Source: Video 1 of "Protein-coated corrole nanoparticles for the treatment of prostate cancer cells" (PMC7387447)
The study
The authors make nanoparticles of a lipophilic gallium corrole, (2)Ga, coated with human serum albumin (HSA). They apply them to cultured human prostate cancer DU-145 cells and examine uptake and effects on the cells, using fluorescent probes and live imaging.

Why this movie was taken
It is part of a set following intracellular calcium after nanoparticle addition; the others use 20 µM nanoparticles or HSA alone as control. By file order this is the 2 µM (2)Ga/HSA recording (the 20 µM movie has the same short caption). Live DU-145 cells were loaded with the calcium indicator Fluo-8 AM (4 µM, 30 min; brighter when calcium rises) and washed three times; nanoparticles were added at the moment imaging began (t = 0), with no separate photoexcitation pulse described. Single grayscale panel, FITC filter, ×20 objective, IN Cell Analyzer 2000 fluorescence microscope. The printed clock (min:s) runs from 00:00 to 10:00; 21 frames, so about 30 s apart if evenly spaced. No scale bar is given.

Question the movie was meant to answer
Does intracellular calcium signal in DU-145 cells change over 10 min with 2 µM nanoparticles, and if so when and in which cells?

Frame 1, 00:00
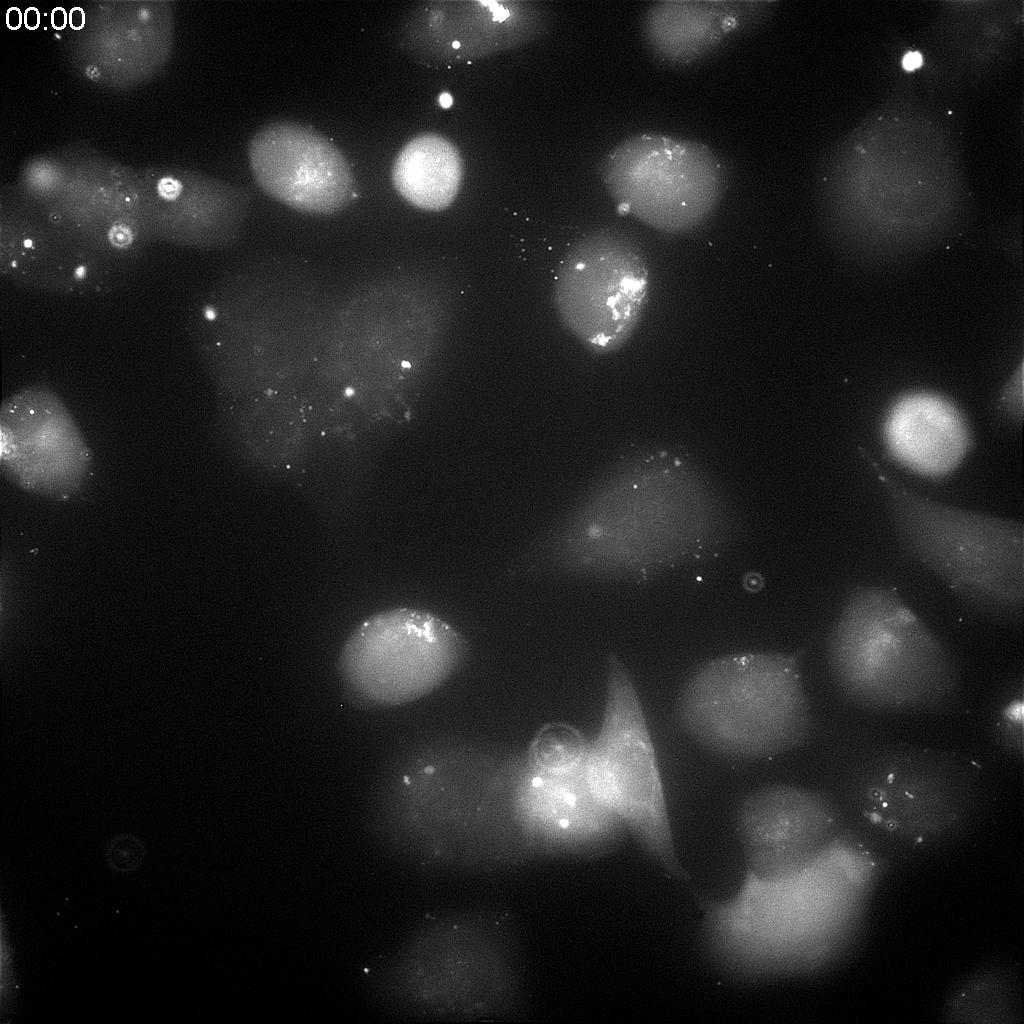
These DU-145 prostate cancer cells normally hold free cytosolic calcium near 100 nM, far below the level outside, by pumping it out across the plasma membrane and into the endoplasmic reticulum, with mitochondria buffering part of any surge. Opening channels in the membrane or the ER would raise it within seconds, and a leaky membrane or failing pumps could cause a slower, sustained rise. Esterases in the cells trap Fluo-8, which brightens when it binds calcium. The experiment asks whether 2 µM albumin-coated gallium corrole, probably taken up by endocytosis over minutes, disturbs this balance.

At the moment of addition the cells form a mixed baseline: spread cells glow faintly, while compact, rounded cells and a touching pair, one of them spindle-shaped, are several times brighter. Some bright cells may already have high calcium, but Fluo-8 is a single-wavelength dye, so thicker cell bodies and uneven loading could give the same pattern. Each cell is therefore best compared with itself later. Intense clusters at one side of several cells are probably dye held in vesicles or stuck to debris, and should not be read as local calcium release. The smooth, rounded bulge on the bright pair could be a membrane bleb or an out-of-focus particle. A single frame cannot show any response yet.

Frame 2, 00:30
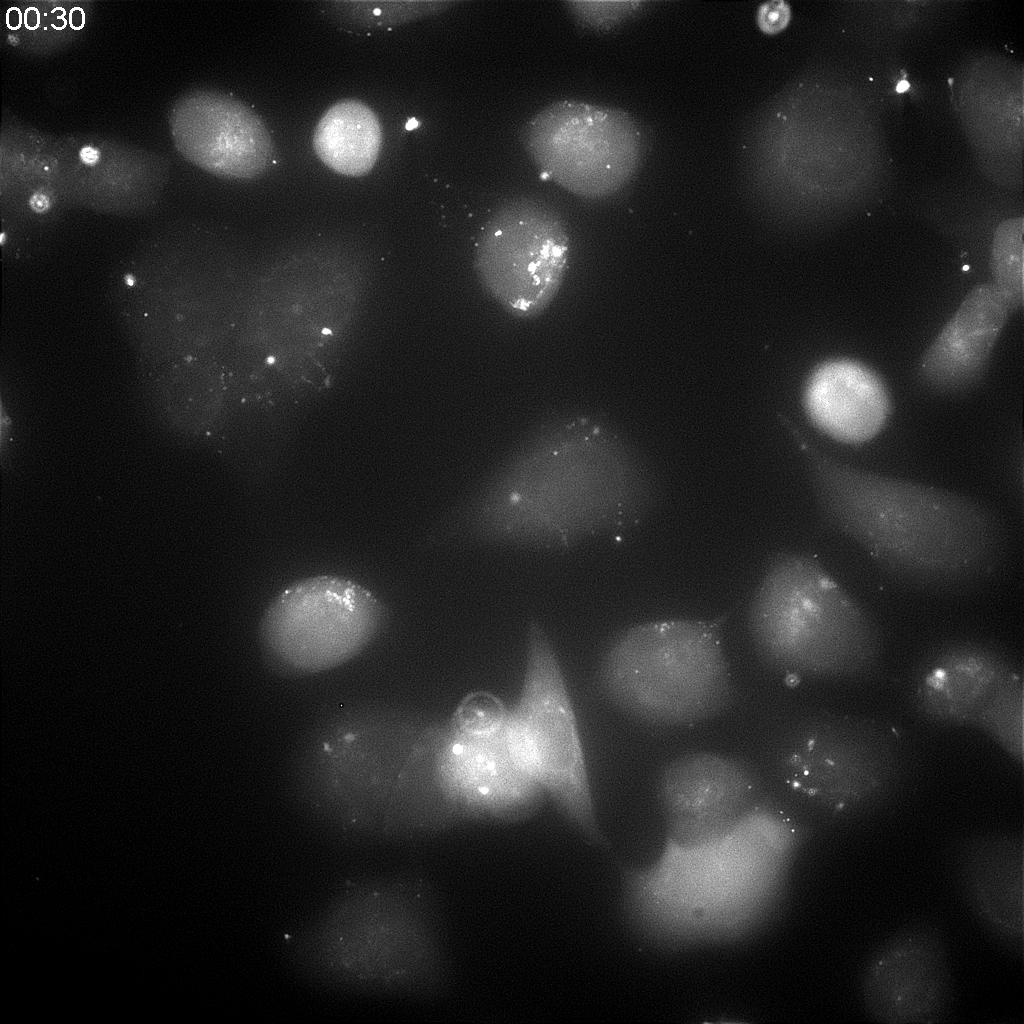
The DU-145 cells show no clear calcium response in the first half-minute. Bright rounded cells, the bright spindle-shaped pair and the faint spread cells keep their relative Fluo-8 order, with changes of mostly 15% or less in either direction. The whole field has shifted together, so this is stage movement rather than migration. Cells nearer one side tend to read dimmer and those toward the other brighter, which fits uneven illumination across the field better than calcium. This second time point is therefore the safer baseline for each cell, and the only one for cells newly in view at the edge.

A large, synchronous opening of plasma-membrane or ER channels would probably have brightened many cells by now, so the nanoparticles have not triggered one. A brief spike between frames, or a small rise, could still have been missed. Uptake over minutes leaves time for a later effect.

The clustered puncta keep their places on their cells while some loose particles drift separately, which fits puncta held in vesicles or stuck to the surface. The bulge also stays with the bright pair, making a bleb or attached particle likelier than a floating one. Its sharper rim, and the crisper puncta in a neighbouring cell, probably reflect a small focus change.

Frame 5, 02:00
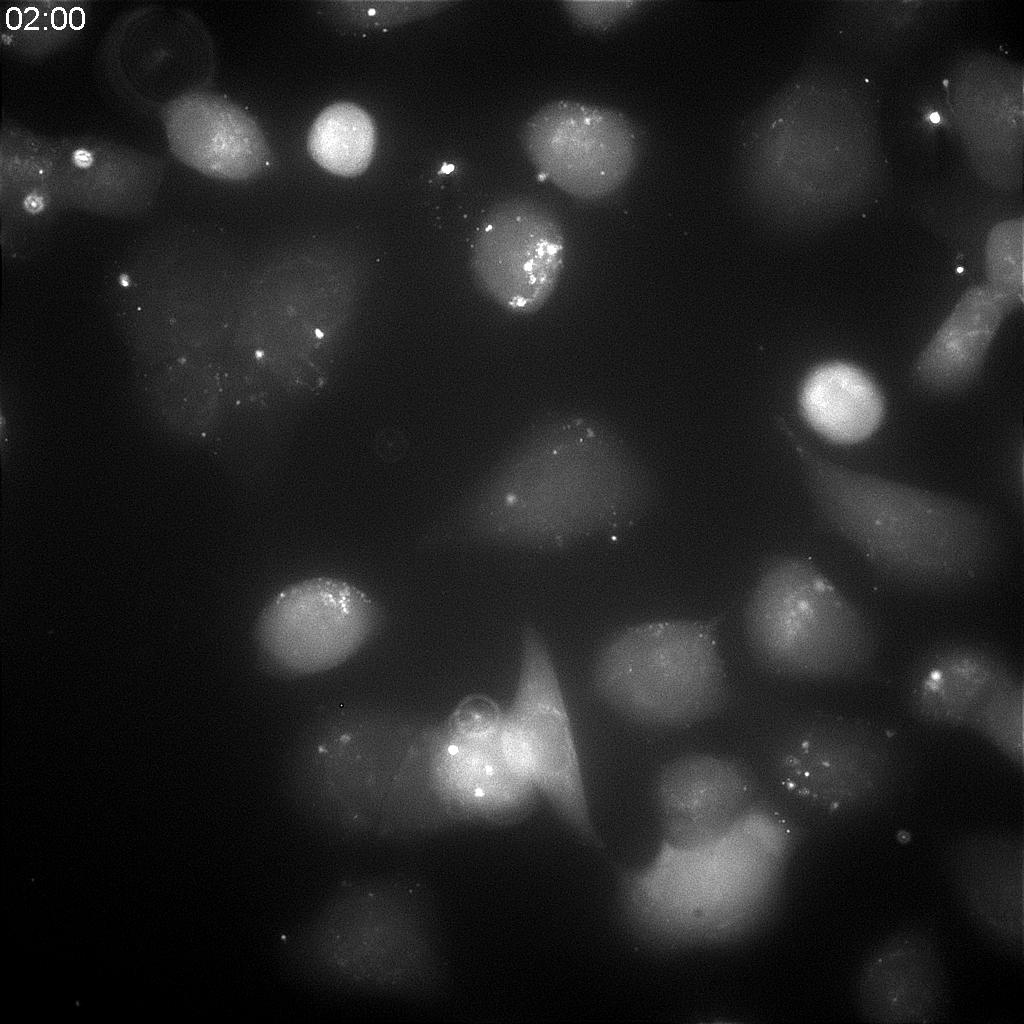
The DU-145 cells are still holding their calcium steady two minutes after addition. Faint spread cells, the bright rounded cells and the spindle-shaped pair each keep about the same Fluo-8 signal throughout, with no brightening that spreads between neighbours. Entry and release are therefore probably still balanced by pumping, although small changes or spikes between samples could be missed. Stable outlines and retained dye also argue against gross membrane rupture. The movie does not show whether nanoparticles have entered yet.

The persistent brightness of the rounded cells argues against short calcium spikes at addition, leaving loading, thickness or sustained high calcium as explanations.

Most puncta keep their arrangement, but one on the large spread cell shifts slightly relative to its neighbours, which could be a moving vesicle or a loosely attached particle. The bulge on the bright pair barely changes over 90 seconds. In other cells, dynamic blebs often expand and retract within a minute or two, so a stable bleb or attached particle now seems likelier.

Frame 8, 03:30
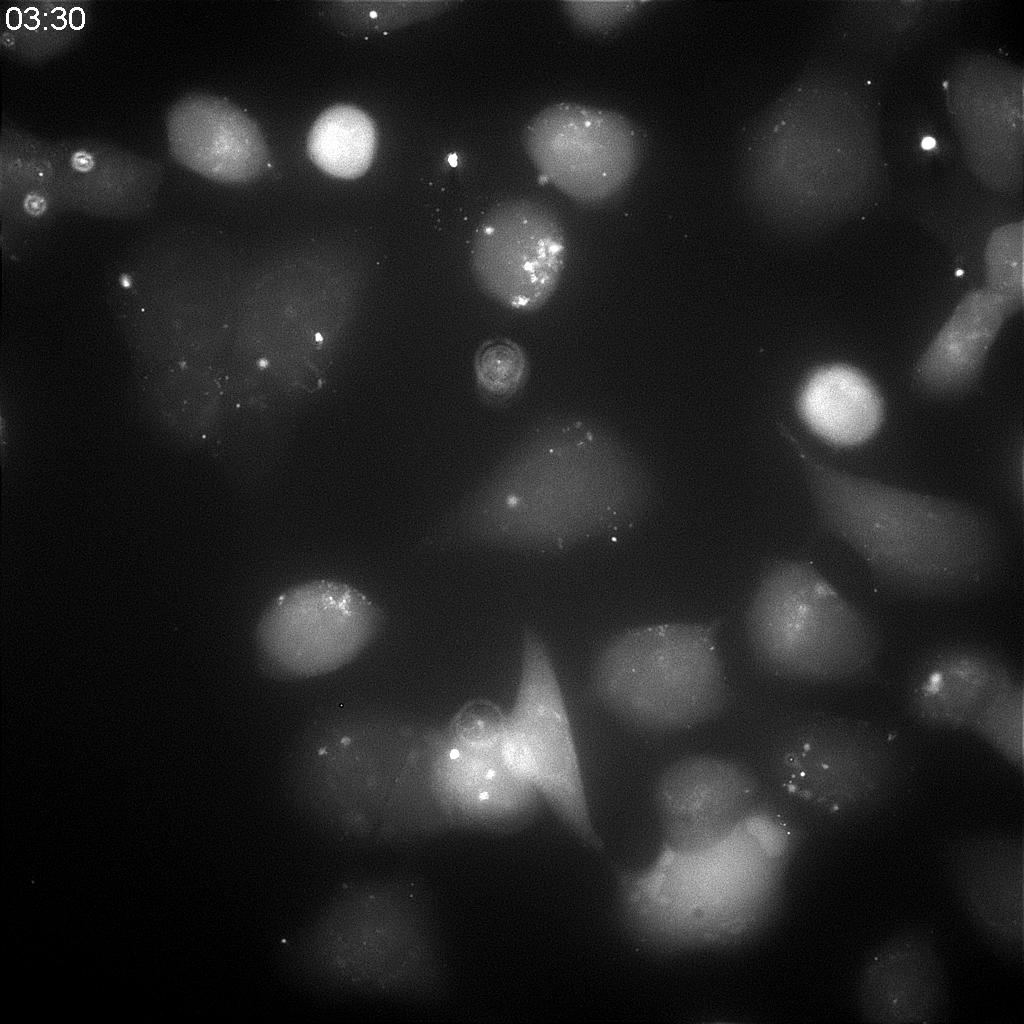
The DU-145 cells still show no shared calcium rise at three and a half minutes: most compact and faint spread cells keep their own Fluo-8 level to within about 5%, and no wave passes between neighbours. The small, brightest rounded cell is the first possible exception, about 8% brighter than at two minutes. Because its neighbours do not rise together, a calcium gain in that one cell is possible, but the change is still small enough for focus to explain. Elsewhere membrane pumps and ER uptake are probably matching any leak.

One large bright cell, beneath a dimmer rounded neighbour, may be starting to bleb. The lobe on its margin becomes rounder and more distinct, and smaller bumps appear along the opposite edge. In blebbing cells, pressure pushes membrane outward where it detaches from the actin cortex. Its body gains only a few percent, close to frame-to-frame variation, so nothing yet ties this to calcium. A focus change could exaggerate the lobes, and one cell cannot implicate the nanoparticles.

The ringed object drifting between cells is floating debris coming into focus, not a responding cell. Its travel contrasts with the bulge on the bright pair, which stays put and so is probably attached.

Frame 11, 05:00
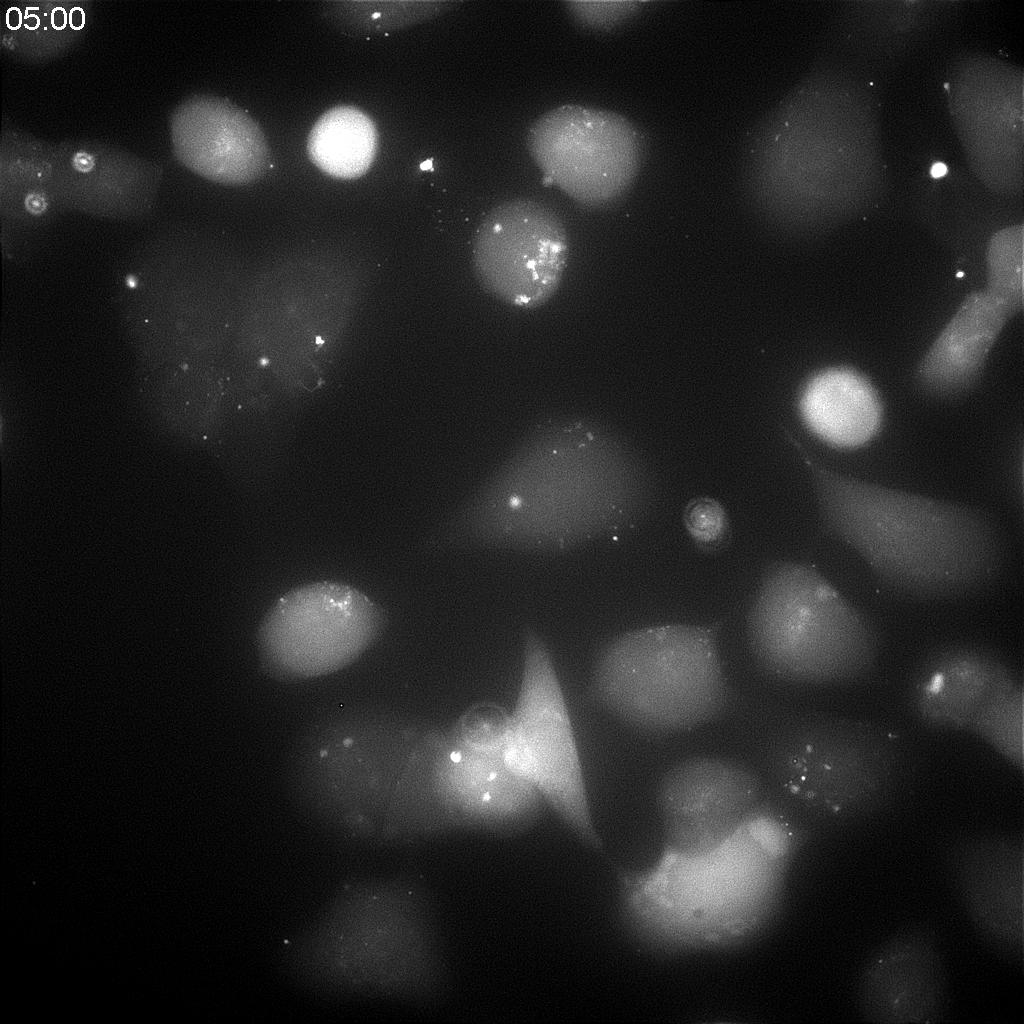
A few DU-145 cells are now gaining Fluo-8 signal while most hold steady, so any calcium disturbance at five minutes is confined to individual cells. The small rounded cell has reached saturation across much of its body, and the spindle-shaped cell and the large cell beneath its rounded neighbour are each about 6–8% brighter than at three and a half minutes. The spindle cell's touching partner dims by about 4% and the faintest spread cells do not rise, so a brighter lamp would not explain the pattern. A slow rise in which entry or store leak slightly outpaces pumping would fit, although focus and cell thickness can also change single-wavelength signal. No synchronous release or wave is evident.

The large cell keeps its marginal lobe at almost the same size for 90 seconds, while the bumps on its opposite edge look slightly crisper. That weakens my suggestion of active blebbing: a slowly changing protrusion, or an attached neighbouring fragment, fits equally well.

In the cell with the dense puncta, one isolated spot shifts inward while the main cluster holds its pattern, consistent with a moving vesicle or loose surface particle. The ringed debris passes over a faint spread cell without any lasting brightening there.

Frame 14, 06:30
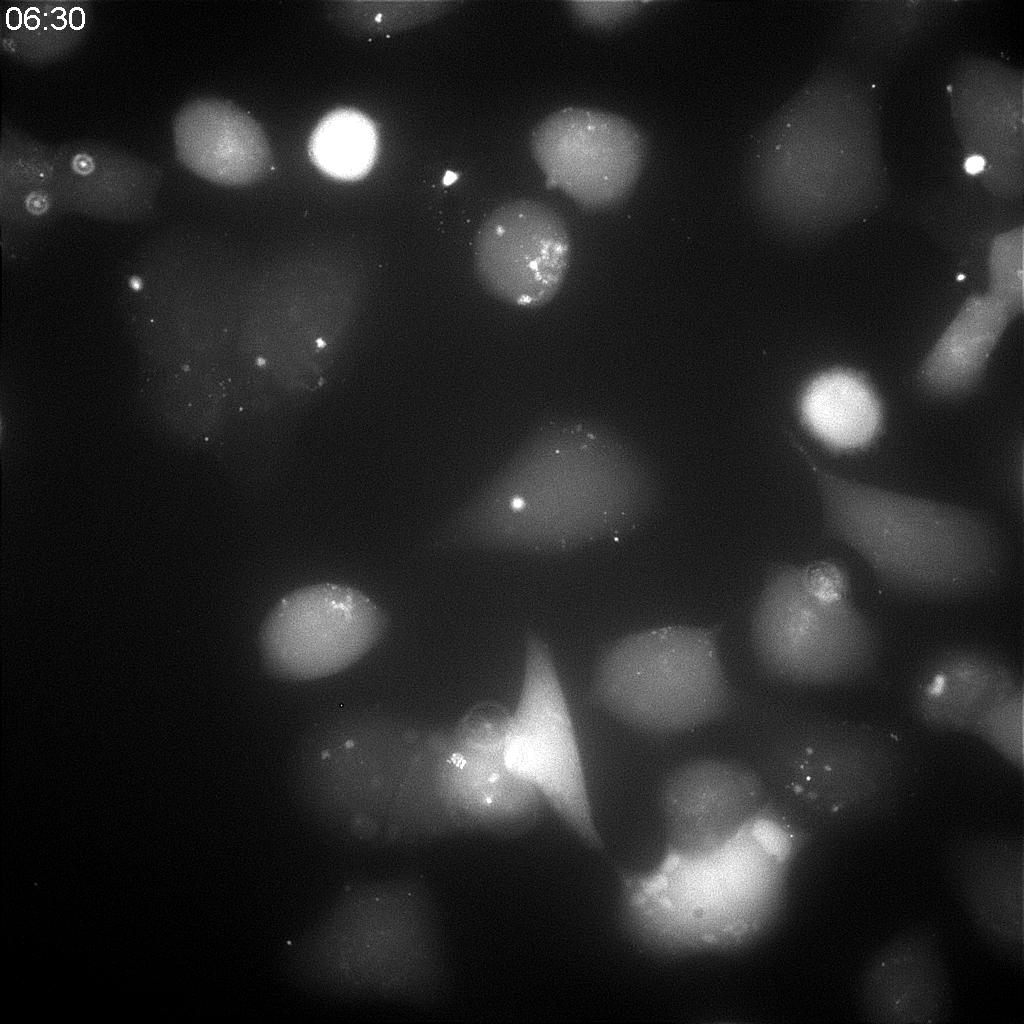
The slow Fluo-8 rise strengthens and spreads to more DU-145 cells by six and a half minutes. The large cell beneath its rounded neighbour gains about 24%, the spindle-shaped cell about 15%, and the teardrop-shaped spread cell about 15%, with smaller gains of 6–8% in the polygonal cell, the tapered cell and the bright rounded cell above it. The spindle's partner and the faintest, widest cells stay flat, so a lamp change cannot account for it. Cytosolic calcium is probably climbing where entry or store leak outpaces pumping, each cell at its own rate and with no wave between neighbours.

The bright rounded cell above the tapered cell also becomes active at its margin. A small knob stands out on one side at 05:30, fades by 06:00, and fainter bumps show elsewhere afterwards. That turnover fits blebs, which in other cells retract over 1–2 minutes [PMC4632591]. The large cell's lobe and folded edge grow more distinct without such cycling, so slow remodelling or refocusing remain possible there.

In the spindle cell's partner, one bright spot resolves into a tight cluster of smaller ones, probably refocusing or a turning aggregate rather than calcium release. The ringed debris moves over a neighbouring cell, whose signal does not clearly rise.

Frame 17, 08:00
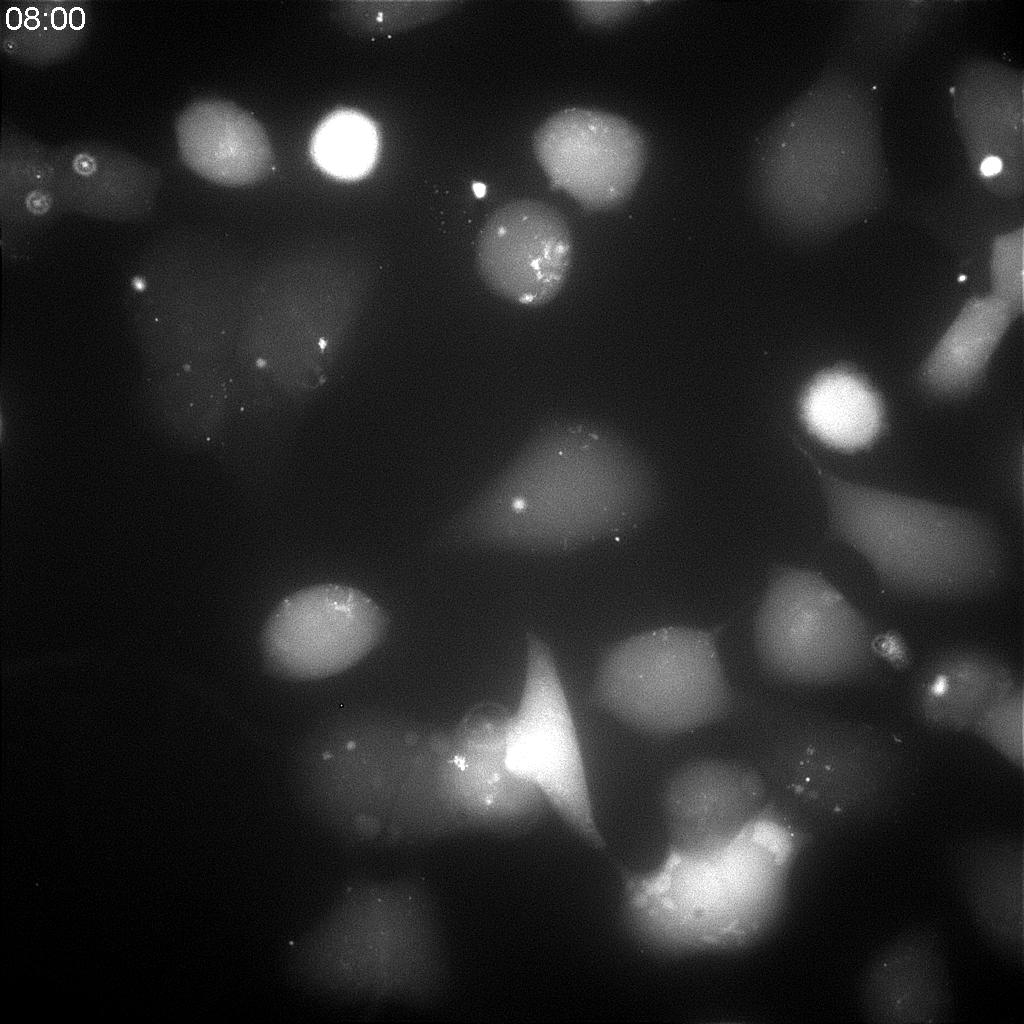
Many DU-145 cells are brightening by eight minutes, so the disturbance now involves much of the population, though at different rates. The compact cell above the one with dense puncta gains about 17%, and the polygonal, tapered and teardrop-shaped cells gain 10–14%. The spindle-shaped cell saturates across its core, and its unsaturated arm rises until about 07:30 and then levels off. The faintest spread cells change by 2% or less and the spindle's partner dims slightly, which argues against a field-wide illumination change. A slow calcium load, with entry or store leak exceeding pumping, fits best, but the dye alone cannot exclude changes in cell thickness or focus.

The bright rounded cell above the tapered one carries a new knob on another part of its margin at 07:30 and 08:00, while its body brightens by about 7%. Shifting knobs on a brightening cell fit ongoing blebbing, although the movie does not show which change drives the other. The large cell's lobe becomes more irregular and its opposite edge more sharply folded, while its body gains only a few percent more; slow cortical remodelling is now somewhat more plausible.

The ringed debris slides off the cell it was crossing, so any contact was not firm adhesion, and that cell's signal changes little.

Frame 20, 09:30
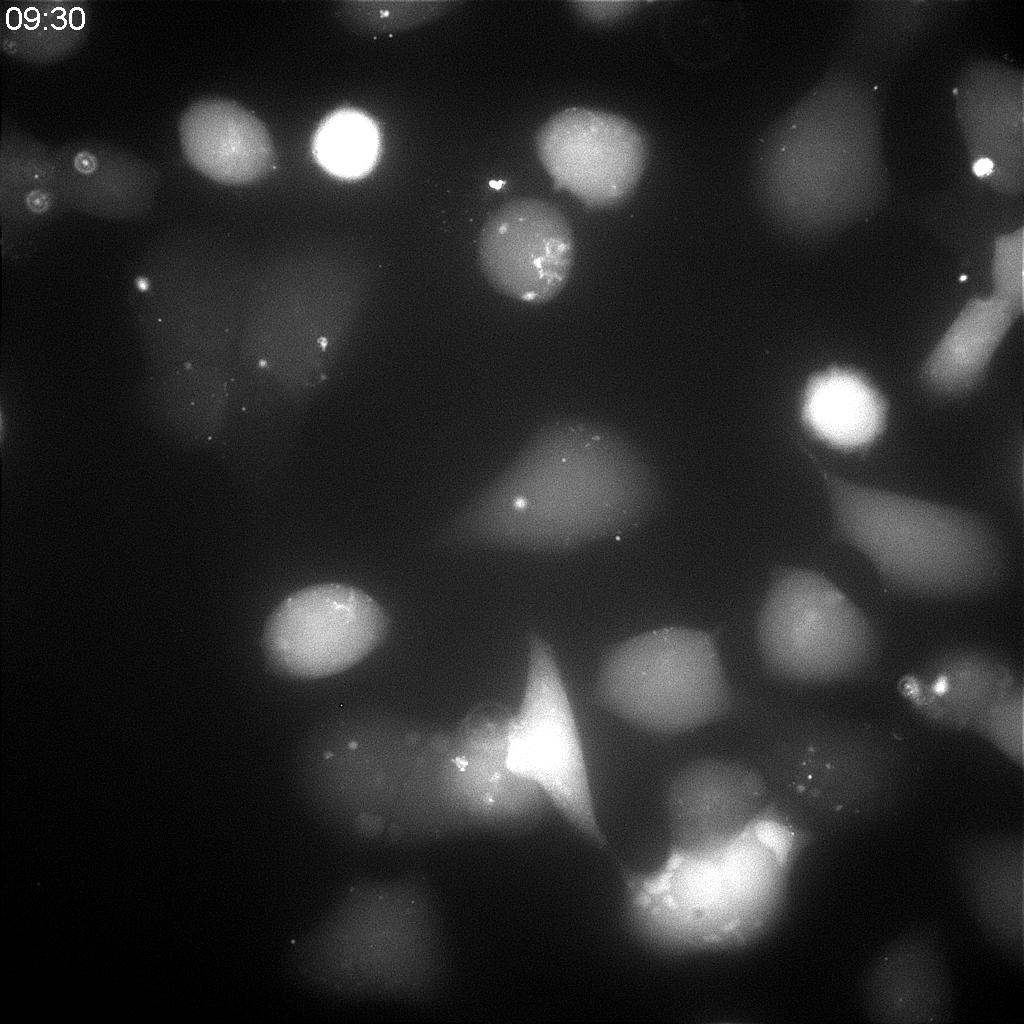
The DU-145 cells keep climbing at nine and a half minutes, and the slow rise now reaches cells that had been late to join. The oval bright cell nearest the empty area gains about 23%, the tapered, teardrop-shaped and upper faint spread cells about 10–12%, and the compact cell above the one with dense puncta about 8%. The widest, faintest cells change by 3% or less and the spindle's partner still dims slightly. If the signal reports calcium, pumps and stores are being outpaced in most cells, without any wave or shared spike. Bleaching would only hide part of such a rise.

The spindle-shaped cell gains little further even in its unsaturated arm, so its rise has slowed rather than merely been clipped. The large cell beneath its rounded neighbour is a little brighter and partly saturated. Its one dark, dye-poor spot, present since early on, is probably a vacuole or organelle that excludes Fluo-8. Its lobe and folded edge persist without cycling.

The rounded cell above the tapered one puts out a knob at its lower margin at 09:00 that is much reduced by 09:30, again a pace that fits blebbing.

The ringed debris reaches the edge of another cell, with no clear Fluo-8 response there.

